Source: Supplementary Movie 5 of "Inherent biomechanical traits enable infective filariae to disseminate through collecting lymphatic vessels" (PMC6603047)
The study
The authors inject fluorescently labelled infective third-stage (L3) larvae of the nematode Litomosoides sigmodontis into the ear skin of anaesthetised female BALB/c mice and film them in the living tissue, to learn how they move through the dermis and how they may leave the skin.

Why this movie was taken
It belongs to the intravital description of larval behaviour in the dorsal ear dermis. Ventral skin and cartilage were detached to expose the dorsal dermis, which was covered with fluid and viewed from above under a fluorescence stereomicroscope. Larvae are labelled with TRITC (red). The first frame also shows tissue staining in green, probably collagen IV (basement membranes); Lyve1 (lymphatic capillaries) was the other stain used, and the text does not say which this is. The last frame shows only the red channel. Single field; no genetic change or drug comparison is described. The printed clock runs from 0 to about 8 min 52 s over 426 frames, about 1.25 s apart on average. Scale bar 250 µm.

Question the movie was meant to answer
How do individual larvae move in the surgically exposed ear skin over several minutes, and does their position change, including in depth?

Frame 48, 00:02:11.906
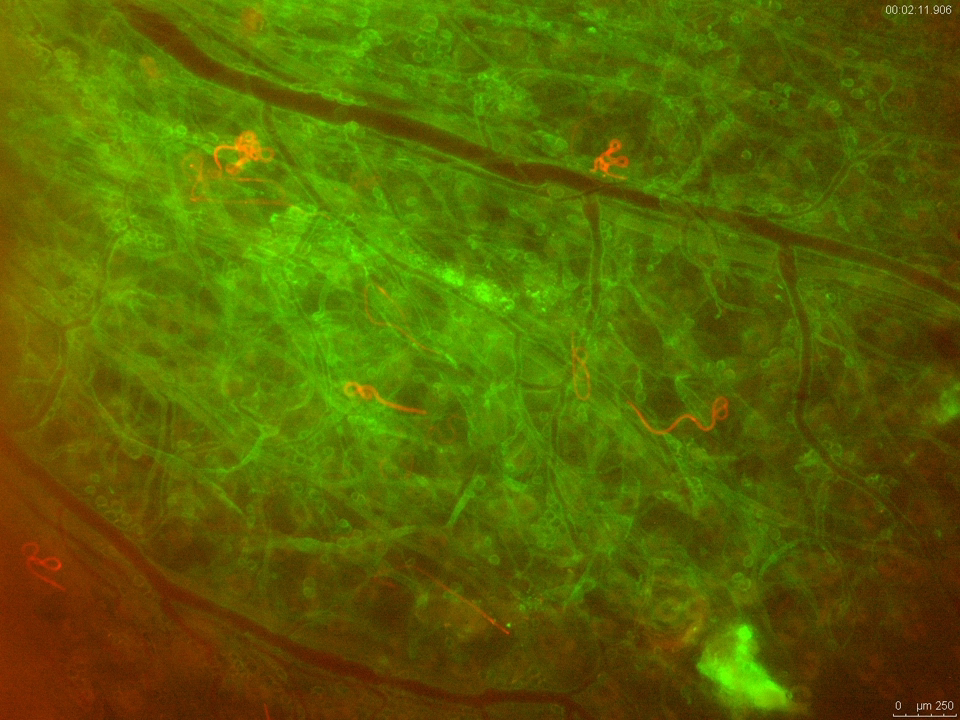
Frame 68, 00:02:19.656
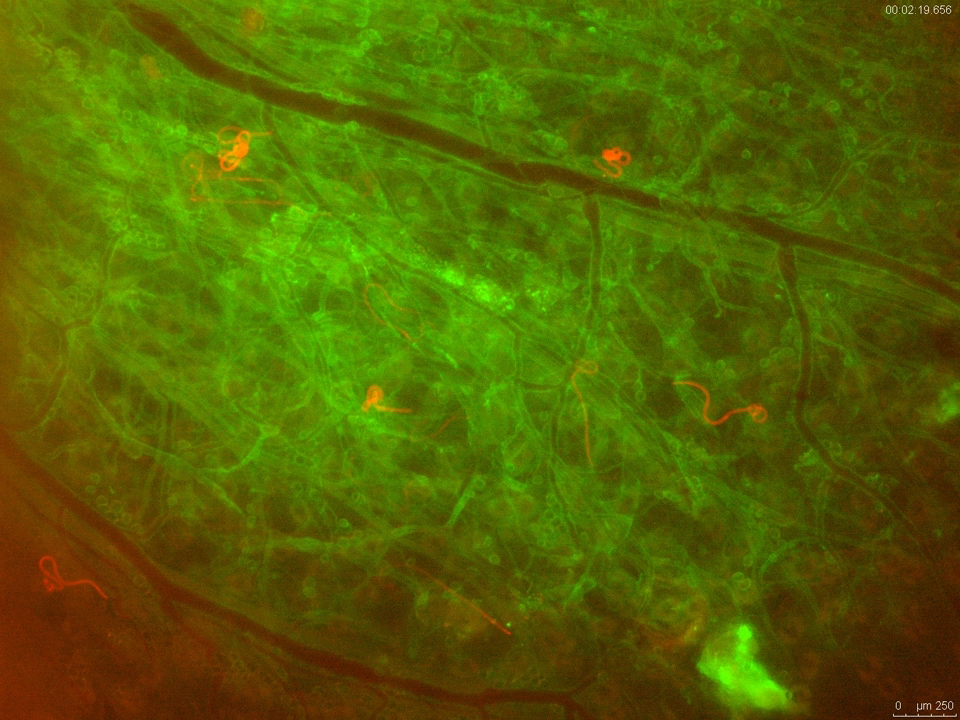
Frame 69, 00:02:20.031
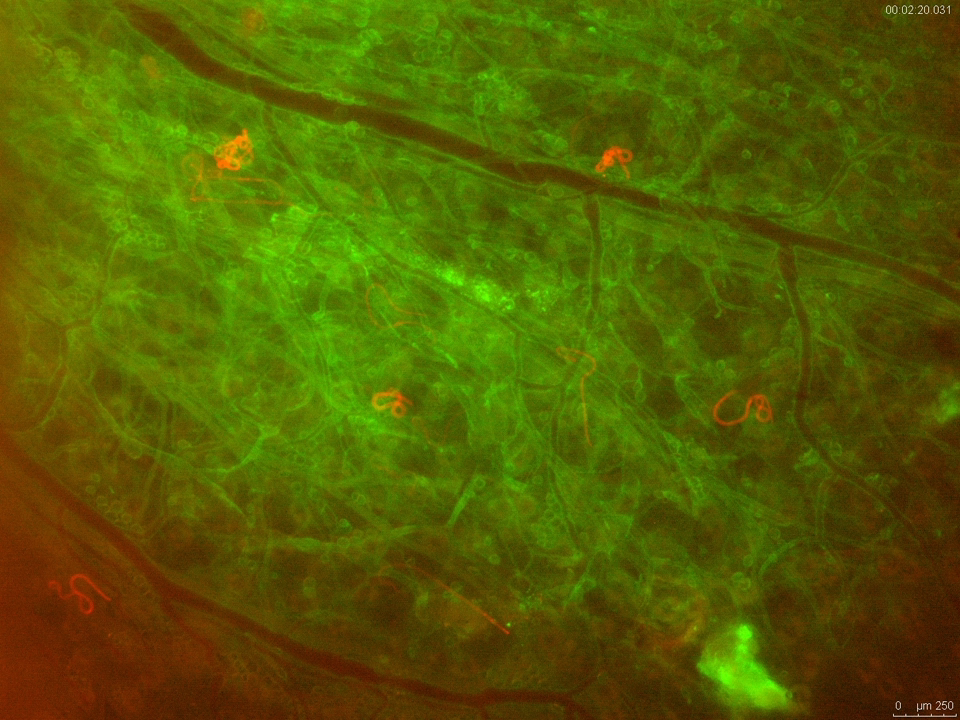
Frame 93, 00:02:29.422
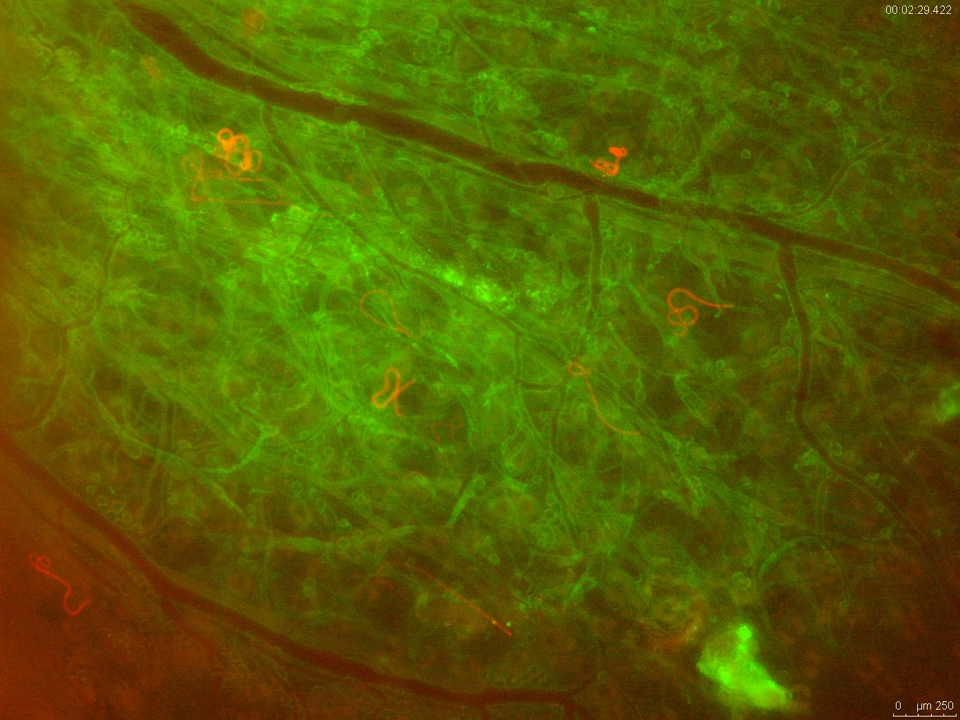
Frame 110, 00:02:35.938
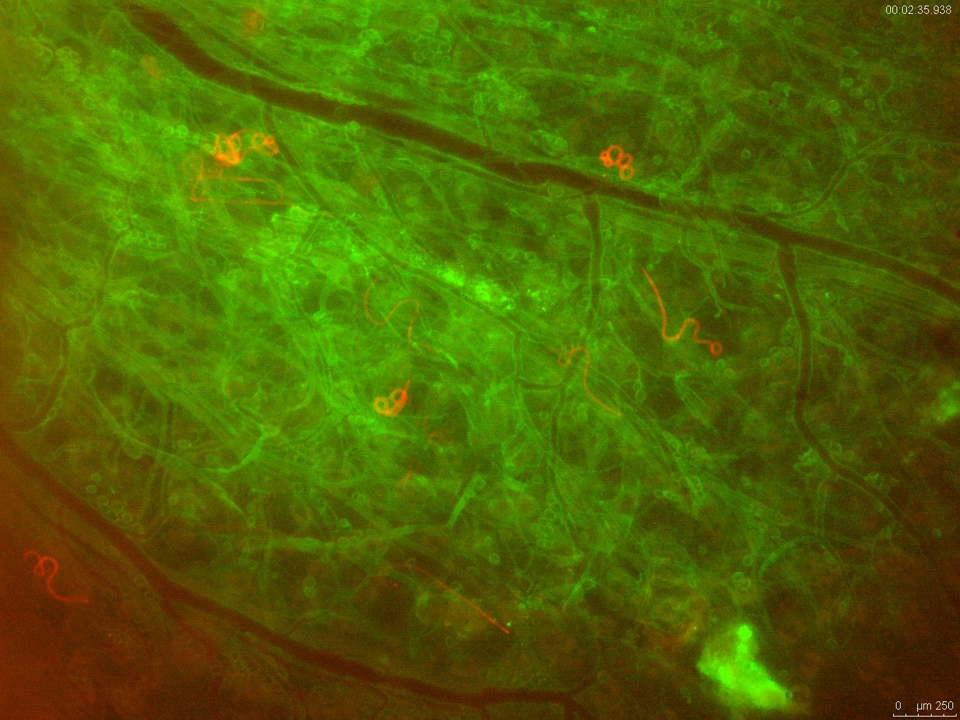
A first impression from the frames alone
The central larva returns again and again to one oblique heading. Seen: for minutes the central larva gathers at the same junction and re-extends along nearly the same oblique line (for example frames 48, 183, 328, 389, 426), with excursions to the opposite side between. In the counterstain a thin oblique linear structure seems to run in a similar direction nearby. Inference: the larva may reuse a soft channel, perivascular space or thin-walled vessel, or it may be held at one point. Neither entry into a vessel nor exact alignment is shown.

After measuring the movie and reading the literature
Skin worm keeps re-using a few tracks
One filaria larva of four measured on exposed mouse skin stayed at a fixed spot for nearly nine minutes and stretched out again and again along a few fixed tracks, two of them repeated to within about one body width; what holds it there was not tested.

Untested first: this film cannot show how deep the larva lies, whether it is in a gap, or what any wall is made of. The claim below is about movement, in one larva.

Infective filaria larvae must find a way through skin. The caption says larvae laid on exposed dermis only slid over it and could not enter, although the main text cites the same film for larvae that had left the dermis. The first reader noticed a central larva returning to one oblique heading.

The film plays the same 213 images twice. In one copy, the larva stays at a fixed hub and stretches along a few tracks: lower-right, down, left and, once, upper-right. Lower-right is the commonest heading, 61 of 145 limb tips, but one of about four. Four of the five cited frames show it; frame 48 does not. The lower arc and the main downward track were each used in three visits to within about one body width. The upper arc and the left track were re-used more loosely, about 2.5 to 3 body widths. The upper-right track and a middle arc were used in one bout only.

Is that more than a preference for some directions? For this larva yes, at 4 of 4 radii. The neighbour passes at 0 of 5, a left-centre larva at 0 of 2 and a lower-left larva at 1 of 4. Two measurements separate it poorly: total area covered is like that of two of the other three larvae, and a block-rotation test is weak. Visits are not fully independent.

Is there a channel? The lower-right limbs run with the collagen IV grain, the left and upper-right ones do not, and the outlines cross or leave visible vessels. A vessel is not supported. The stained network does not move detectably with the larva, but that test is weak.

My best explanation, an inference at about even odds, is a small preformed gap with a few openings. The authors' gel film offers a parallel by eye: a larva in a fluid-filled void keeps extending along one channel. Surface grooves remain a real rival, and the caption favours them.

The nearest known result is the source paper itself, which reports probing and sets void entrapment aside; a later paper says overlaid larvae could probe but not enter. What is left as new is the measured re-use of separate tracks by one larva, not seen by measurement in any other movie. Optical sections at the hub, with lymphatic and blood vessel stains, would decide.

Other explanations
1. Surface grooves or fibre bundles guiding a larva in a thin fluid film, with no gap. About 30%. For: the caption; lower-right limbs follow the collagen IV grain (cos2 0.63; shifted 0.19, p 0.018; rotated p 0.057) and the downward limbs weakly (0.58; p 0.062 and 0.17). Against: left and upper-right limbs do not (-0.03 and -0.43); the neighbour roams.
2. Vessel or perivascular sheath. About 5%. For: the oblique vessel pair (about 43 deg) is near the upper arc's mean axis (54 deg). Against: the outlines cross or leave visible vessels; one hub serves four directions.
3. Anchored at one point and swinging freely. About 12%. For: fixed hub; Strongyloides held by the head in skin behaves like this. Against: empty sectors and tracks tighter than a smoothed heading preference.
4. Artefact of replay, drift or segmentation. About 3%. One copy was used for all statistics, drift is small, and the unsegmented projection shows the same tracks. The segmentation keeps only bodies touching the hub, which favours a hub pattern.

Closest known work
Nearest: PMC6603047 (source, opened): same larvae, probing and void entrapment; no re-used branching tracks in the parts read. PMC6978462 (opened): overlaid larvae 'could probe the exposed skin but were unable to enter the dermis'; no tracks in the passages read. PMC1177976 (opened): L. sigmodontis L3 in subcutaneous slices, 30-s films, pushing on denser tissue; no returns described in the passages read. PMC12350745 (opened): Strongyloides pushes, punctures and aborts, anchored by the head; other genus, outer skin. PMC2430527 (abstract only): C. elegans movement shaped by posts. What is left as new: the measured re-use of separate tracks by one larva.

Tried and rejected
Replay, drift and segmentation as causes: not sufficient. Alignment with the collagen IV grain: significant for all limbs pooled (0.32; p 0.03 shifted), carried by the lower-right arm; left and upper-right not aligned; positive check on a hand-placed vessel line 0.70. Tissue deformation: none at the larva, weak test. Block rotation: weak separation. A check returned nothing and was replaced by a check. Uniform-heading null alone was not enough: the lower-left and left-centre larvae also beat it, so the smoothed null is the one relied on. Searches: checks. My first draft put the upper arc within one body width; a check shows about 2.5, and this is corrected.

